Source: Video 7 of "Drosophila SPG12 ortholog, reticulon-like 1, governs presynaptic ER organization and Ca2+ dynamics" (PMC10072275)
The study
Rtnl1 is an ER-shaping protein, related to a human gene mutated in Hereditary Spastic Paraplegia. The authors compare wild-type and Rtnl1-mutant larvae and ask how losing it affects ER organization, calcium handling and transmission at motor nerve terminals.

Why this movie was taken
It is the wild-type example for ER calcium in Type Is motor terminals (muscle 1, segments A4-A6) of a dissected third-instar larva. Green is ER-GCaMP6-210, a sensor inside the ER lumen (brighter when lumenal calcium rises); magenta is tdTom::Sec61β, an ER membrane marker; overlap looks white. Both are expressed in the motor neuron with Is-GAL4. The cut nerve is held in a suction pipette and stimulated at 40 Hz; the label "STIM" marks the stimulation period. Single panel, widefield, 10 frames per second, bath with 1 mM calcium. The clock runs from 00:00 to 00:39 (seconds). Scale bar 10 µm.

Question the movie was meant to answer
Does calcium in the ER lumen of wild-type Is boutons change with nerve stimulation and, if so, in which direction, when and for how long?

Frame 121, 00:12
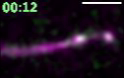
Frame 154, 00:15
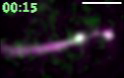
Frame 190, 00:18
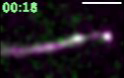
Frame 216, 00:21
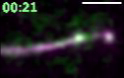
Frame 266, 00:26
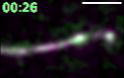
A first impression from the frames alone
A 2 s train leaves ER lumenal calcium raised for at least 27 s, with filling that slows for nearly 20 s and no decay before the recording ends. ER-GCaMP6-210 rises after STIM ends, keeps climbing to about 31 s and is nearly flat to 39 s, while Sec61β in the bouton, varicosity and entering axon stays near its pre-train brightness. In earlier fly work cytosolic calcium clears in several seconds, so residual entry alone hardly explains filling at 20-30 s. By inference, calcium returned by mitochondria, store-operated entry, or a lasting change in SERCA or leak could feed or hold the store, making it a slow record of recent firing. A lumenal pH change or a slow drift of the sensor under light remains possible.

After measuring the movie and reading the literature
Nerve firing leaves synaptic ER calcium raised
In this one wild-type fly nerve ending, two seconds of firing makes the ER calcium sensor dim and then brighten over about 15 seconds and stay bright until recording stops; the source paper already plots this, and its own traces show that many similar endings respond weakly or not at all.

The tests that would settle this come first, because they are missing: no terminal was filmed without a train, none carried a lumenal pH or calcium-insensitive sensor, no pump or entry route was blocked, and filming stopped at 40 s. The cause is therefore inferred.

What is seen is clear. In this single wild-type Type Is terminal the ER sensor dips by about 17% during the train, then rises, reaching half its final gain 4 s after the train and 90% by about 15 s. It stays high in 5 of 5 regions and 6 of 6 slices. The plateau is flat overall within error, but the bouton still climbs and a slight decay in the varicosity cannot be excluded. The membrane marker changes little, by -9% to +13% per slice. The doubling on screen is exaggerated by black clipping.

The rise recurs in 4 of 4 varicosities of the wild-type Type Ib movie and in 0 of 13 slices of the two mutant recordings, although those creep up a little late. The sensor was dimming before the train, so light-driven brightening is unlikely to explain the whole effect. Yet not all wild-type Type Is terminals do this: the paper's own 40 Hz traces end anywhere from about -0.08 to +0.18, some at or below baseline, with a mean near +0.03. This movie is a strong responder or is strongly contrast-stretched.

The first reader argued that cytosolic calcium clears too soon to feed the ER at 20-30 s. That is weak. Full cytosolic recovery in Type Is boutons takes about 10-13 s after peak, and in the Type Ib cytosolic movie 20% excess remains 10 s after the train. Residual cytosolic calcium can thus supply most of the filling. Mitochondria remain loaded past 40 s, so calcium return from them is possible, but the authors say their kinetics do not resolve even which way mitochondria are fed.

The finding is in the source paper, which cites this very movie for a slow increase outlasting the cytosolic response and plots it in Figs. 6, 9 and S11. Oliva 2020, with the same sensor and neurons, had already described peaks at five or more seconds, returns taking minutes, and recordings ending before baseline. Only the 'record of firing' idea goes further, and nothing here tests it. Real, ordinary, low interest.

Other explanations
(a) Slow brightening of the sensor under light: about 7%. Against: downward trend before the train, start just after STIM, 0 of 2 mutant recordings with a comparable rise. For: the mutants do creep up late by 0-26%, and no train-free movie exists, so a small drift could contribute.
(b) Lumenal pH change: about 13%. For: stimulation shifts pH in fly boutons (about -0.1 unit, PMC4282566, abstract only); GCaMP is pH-sensitive (established knowledge). Against: acidification would dim, not brighten, the sensor, and recovery is reported. Lumenal pH never measured.
(c) Focus, movement or ER redistribution: about 5%. Against: sharpness, width, position steady. For: Sec61β varies by -9% to +13% between slices, far below the green change. V9 is less steady: Sec61β falls 3-17% late and its green dips at 16-20 s.
(d) Display scaling: does not create the rise, does inflate it.
(e) Source of late filling: residual cytosolic calcium is the simplest. Mitochondrial return is possible: Is mitochondria remain raised at 40 s and beyond. SOCE or altered SERCA/leak cannot be separated.

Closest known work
Nearest opened: PMC7438849 (Oliva 2020). Same sensor, same larval Type Is/Ib motor neurons, same 2 s trains, including 40 Hz at muscle 1 Is. Rise peaks five or more seconds after stimulation, 'slow return to resting levels, in some cases over minutes', sharp early decreases in about 10% of nerves, 'lumenal [Ca2+] not always returning to baseline during our recordings', effects that could endure 'well beyond the original train'. Left as new: only per-region numbers for one terminal. PMC10072275 (source, opened): plots the experiment. PMC10467020 (opened): evoked ER calcium increases in hippocampal boutons; kinetics not compared. PMC4282566: abstract only. de Juan-Sanz 2017: not opened, cited in PMC7438849 for slow dynamics.

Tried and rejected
Duplicate frames (none); drift and focus; rising background (none); saturation (only bouton strongly affected; unsaturated regions plateau too); a rise in both channels (Sec61β nearly flat); light-driven brightening as the whole effect (downward pre-train trend). My first draft misplaced the V5 decay times: the +60% block lies about 4-6 s after STIM, corrected with a check. The V5 figures depend on the mask (a check versus) and V5 has saturated pixels. Searches gave no direct test of SOCE or mitochondria-to-ER transfer in fly terminals and no lumenal pH control.

